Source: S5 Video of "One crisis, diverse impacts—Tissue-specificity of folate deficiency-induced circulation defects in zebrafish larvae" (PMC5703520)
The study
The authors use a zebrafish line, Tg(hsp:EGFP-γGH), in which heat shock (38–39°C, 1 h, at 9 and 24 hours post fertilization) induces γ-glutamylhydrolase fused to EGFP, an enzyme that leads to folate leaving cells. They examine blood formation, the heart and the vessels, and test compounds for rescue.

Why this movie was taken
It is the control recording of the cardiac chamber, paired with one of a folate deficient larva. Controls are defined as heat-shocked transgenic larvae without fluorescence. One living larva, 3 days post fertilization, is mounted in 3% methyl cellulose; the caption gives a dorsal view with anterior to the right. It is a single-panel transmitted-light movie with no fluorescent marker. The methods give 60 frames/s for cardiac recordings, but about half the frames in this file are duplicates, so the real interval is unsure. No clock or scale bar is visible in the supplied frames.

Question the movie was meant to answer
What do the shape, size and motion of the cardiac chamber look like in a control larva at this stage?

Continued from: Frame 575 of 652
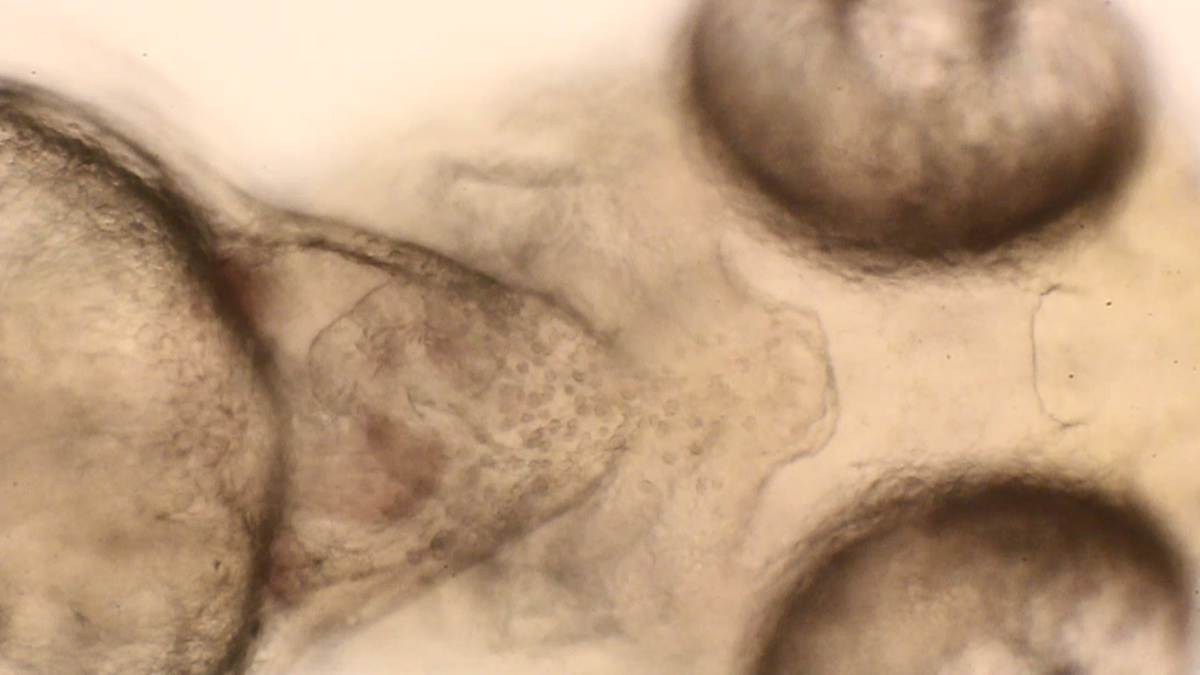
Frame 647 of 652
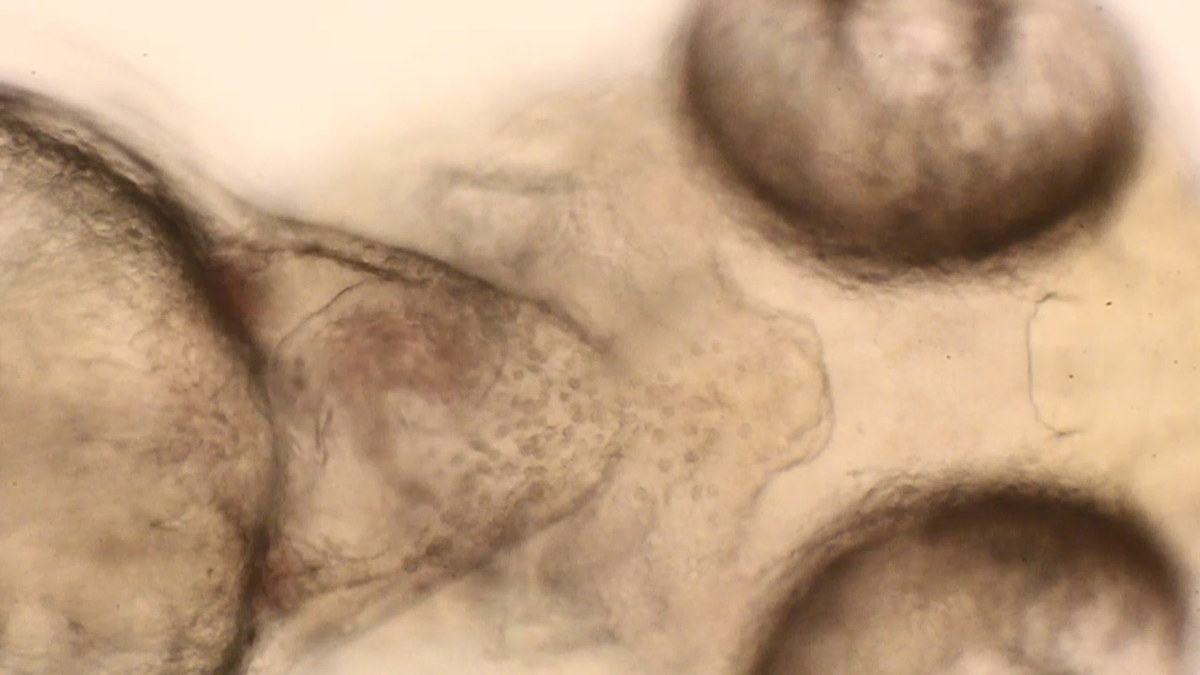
The atrium has almost finished emptying into the ventricle. A thin tail of blood still curves back from the full ventricle along the atrium's forward side, so the atrioventricular canal is probably still open. Just before this, with blood already bridging the chambers, the atrium's yolk side turned from pink to clear. That change, ahead of the clearing on the forward side, supports contraction starting near the inflow better than a dense front alone, although wall motion is not traced directly. The ventricle's outer wall was already easing toward the yolk before blood crossed, as expected from relaxing muscle, and bulges fully as the blood arrives, consistent with added passive stretch by the atrial stroke.

About three beats have passed at the same 22-frame spacing, with ventricular ejection again more gradual than filling. The control baseline is therefore a compact, two-chambered heart with regular alternation, good venous return, some residual ventricular blood and a narrow pericardial space. It comes from one larva over a short recording, so it cannot show normal variation.

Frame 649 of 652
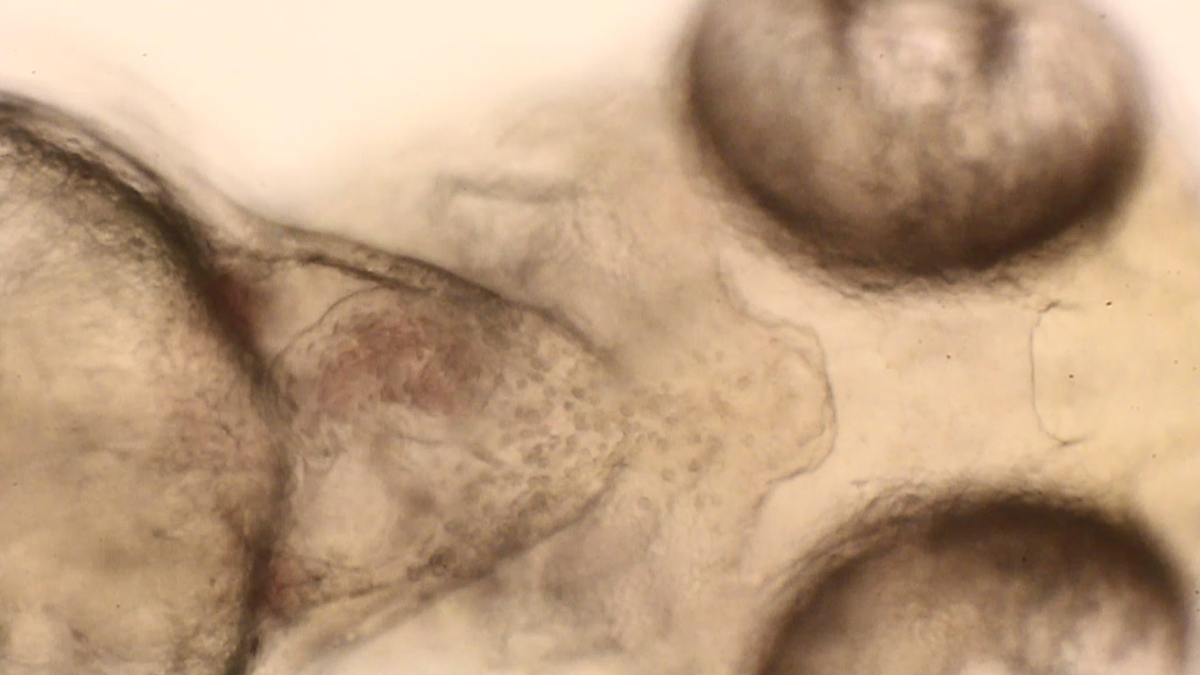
The atrium has finished emptying, and the ventricle now holds a full load of blood just before ejecting. The thin tail that still bridged the chambers is gone within a frame or so, and the blood has gathered into one compact pool on the ventricular side. The canal is probably closing or already closed, but the tail would also vanish if the atrium had simply run out of red cells, and no valve is resolved.

The pooled blood changes from smooth to coarsely grained as transfer ends, which fits the earlier reading that red cells slow almost to rest in the hold between filling and ejection. The ventricle's outer wall stays bulged toward the yolk, so ejection is not yet evident.

The atrium is a pale window with grey, gathered-looking tissue alongside, and has not visibly begun to refill. Venous blood remains at the yolk margin on both sides, ready for the next filling.

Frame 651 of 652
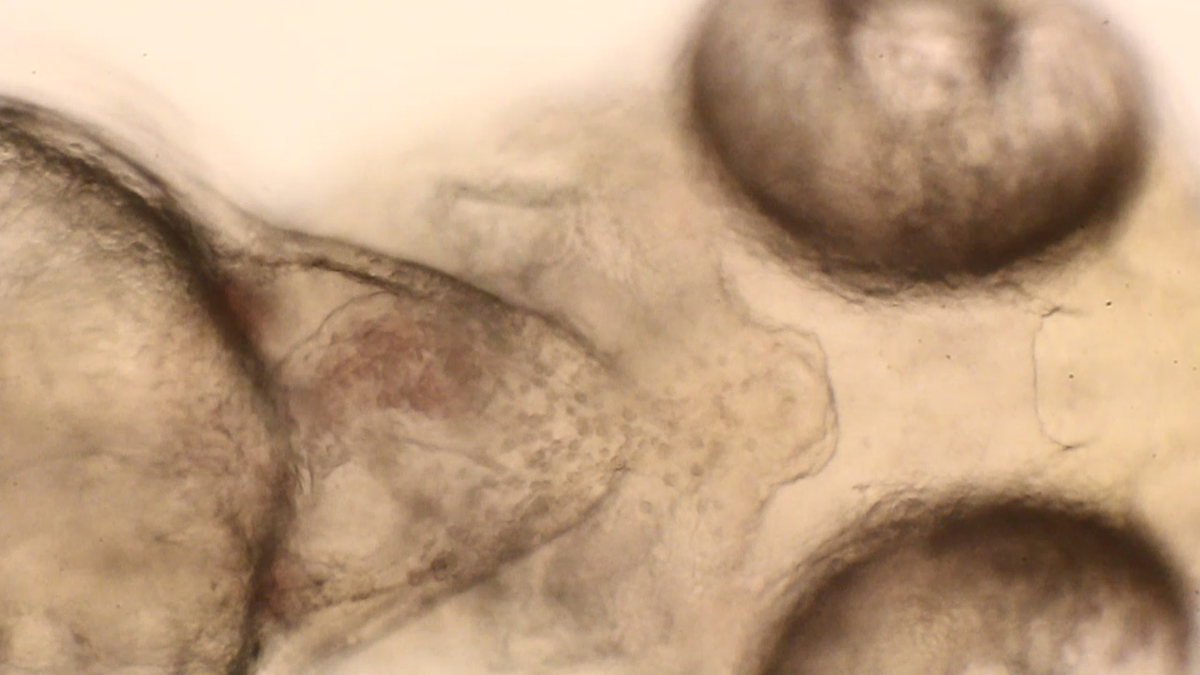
The heart is still in the brief hold between filling and ejection. The ventricle keeps its coarsely grained blood, so red cells are probably still moving slowly, and its outer wall remains bulged toward the yolk. The pool is as large as a moment ago and no denser, and it spreads slightly toward the yolk rather than drawing forward, so ventricular muscle shows no sign of contracting yet. No blood is seen leaving toward the outflow tract. The larva as a whole shifts in these last frames, so the heart's movement with it should not be read as a beat.

The atrium remains a clear window with no returning pink blood, which argues against substantial backflow through the canal as the hold continues. Venous blood still waits at the yolk margin. The pericardial space stays narrow, so the recording closes on the same compact, regularly filling heart it showed throughout.

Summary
The larval heart works as two pumps in series. Venous blood gathers where the yolk meets the body wall, fills the atrium, crosses the atrioventricular canal into the ventricle, and leaves forward toward the outflow tract. Haemoglobin supplies the contrast that reveals this path. In the first beats the ventricle empties as the atrium fills (frames 1–7), then its wall recoils (frame 11). The atrium then clears within a few frames, from its yolk side forward, and loads the ventricle (frame 17), which holds briefly and ejects more gradually while the atrium refills (frame 23). Atrial transfer recurs 29 times, every 22.6 file frames with about 1% variation: about 11 s at 160 beats per minute if the file runs at 60 frames/s, which is uncertain. The atrium is filling beside a small ventricle at frame 253, is nearly full beside a still poorly filled ventricle at frame 575, and is clear beside a full ventricle at frame 651. Steady pacing and venous return probably maintain this pattern. The slow shift in the kymograph is the whole larva drifting, and it jumps abruptly in the last few frames; neither is a cardiac change.

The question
The movie answers partly. Shape and motion are clear: a compact, two-chambered heart occupies most of a narrow, tapering pericardial space, with regular alternation and no visible swelling or progressive dilation. Frame 17 shows the emptied atrium and full ventricle, frames 253 and 575 the atrium loaded before transfer, and frame 651 the filled ventricle again. Blood crosses forward without obvious backflow, though small leaks could be missed.

Size is answered only relatively, because there is no scale bar and the chambers overlap. Absolute heart rate and ejection fraction are also unsettled. This single larva cannot define normal variation, and an effect of folate deficiency needs the paired recording.

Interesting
1. The flow order places the atrium on the side that is anatomically left only if this is a ventral view, whereas the caption says dorsal. The atrium is normally left-sided and the ventricle right-sided by 48 hours (PMC7914448), and here the heart, jaw and overlying skin are seen with no brain or ear covering them. The caption is therefore probably wrong, and the looping normal; I am fairly confident of both. Imaging the same larva from both sides with an atrial or ventricular myosin reporter would confirm it.

2. The ventricle's outer wall recovers about a third of its travel before the atrial squeeze, yet only about a tenth of the rise in blood-filled area comes then; the rest arrives within about three frames of the stroke. The ventricle also retains some blood after ejection. It seems to relax first and depend on the atrial stroke to fill, perhaps because the young wall resists stretch. I am confident of the timing, but not of the mechanics, and red-cell area in one projection is only a proxy for volume. High-speed light-sheet imaging of labelled myocardium and red cells, with atrial pacing or optogenetic silencing, would test this.

3. Small round cells at the cavity's anterior tip, extending over the jaw, scarcely move with the beat. In the lateral control recording, similar cells lie in the body wall over the front of the pericardium. They are probably skin cells, perhaps ionocytes or mucous cells; their identity is a guess. Focal sectioning with ionocyte, mucous-cell and blood-cell markers would identify them.

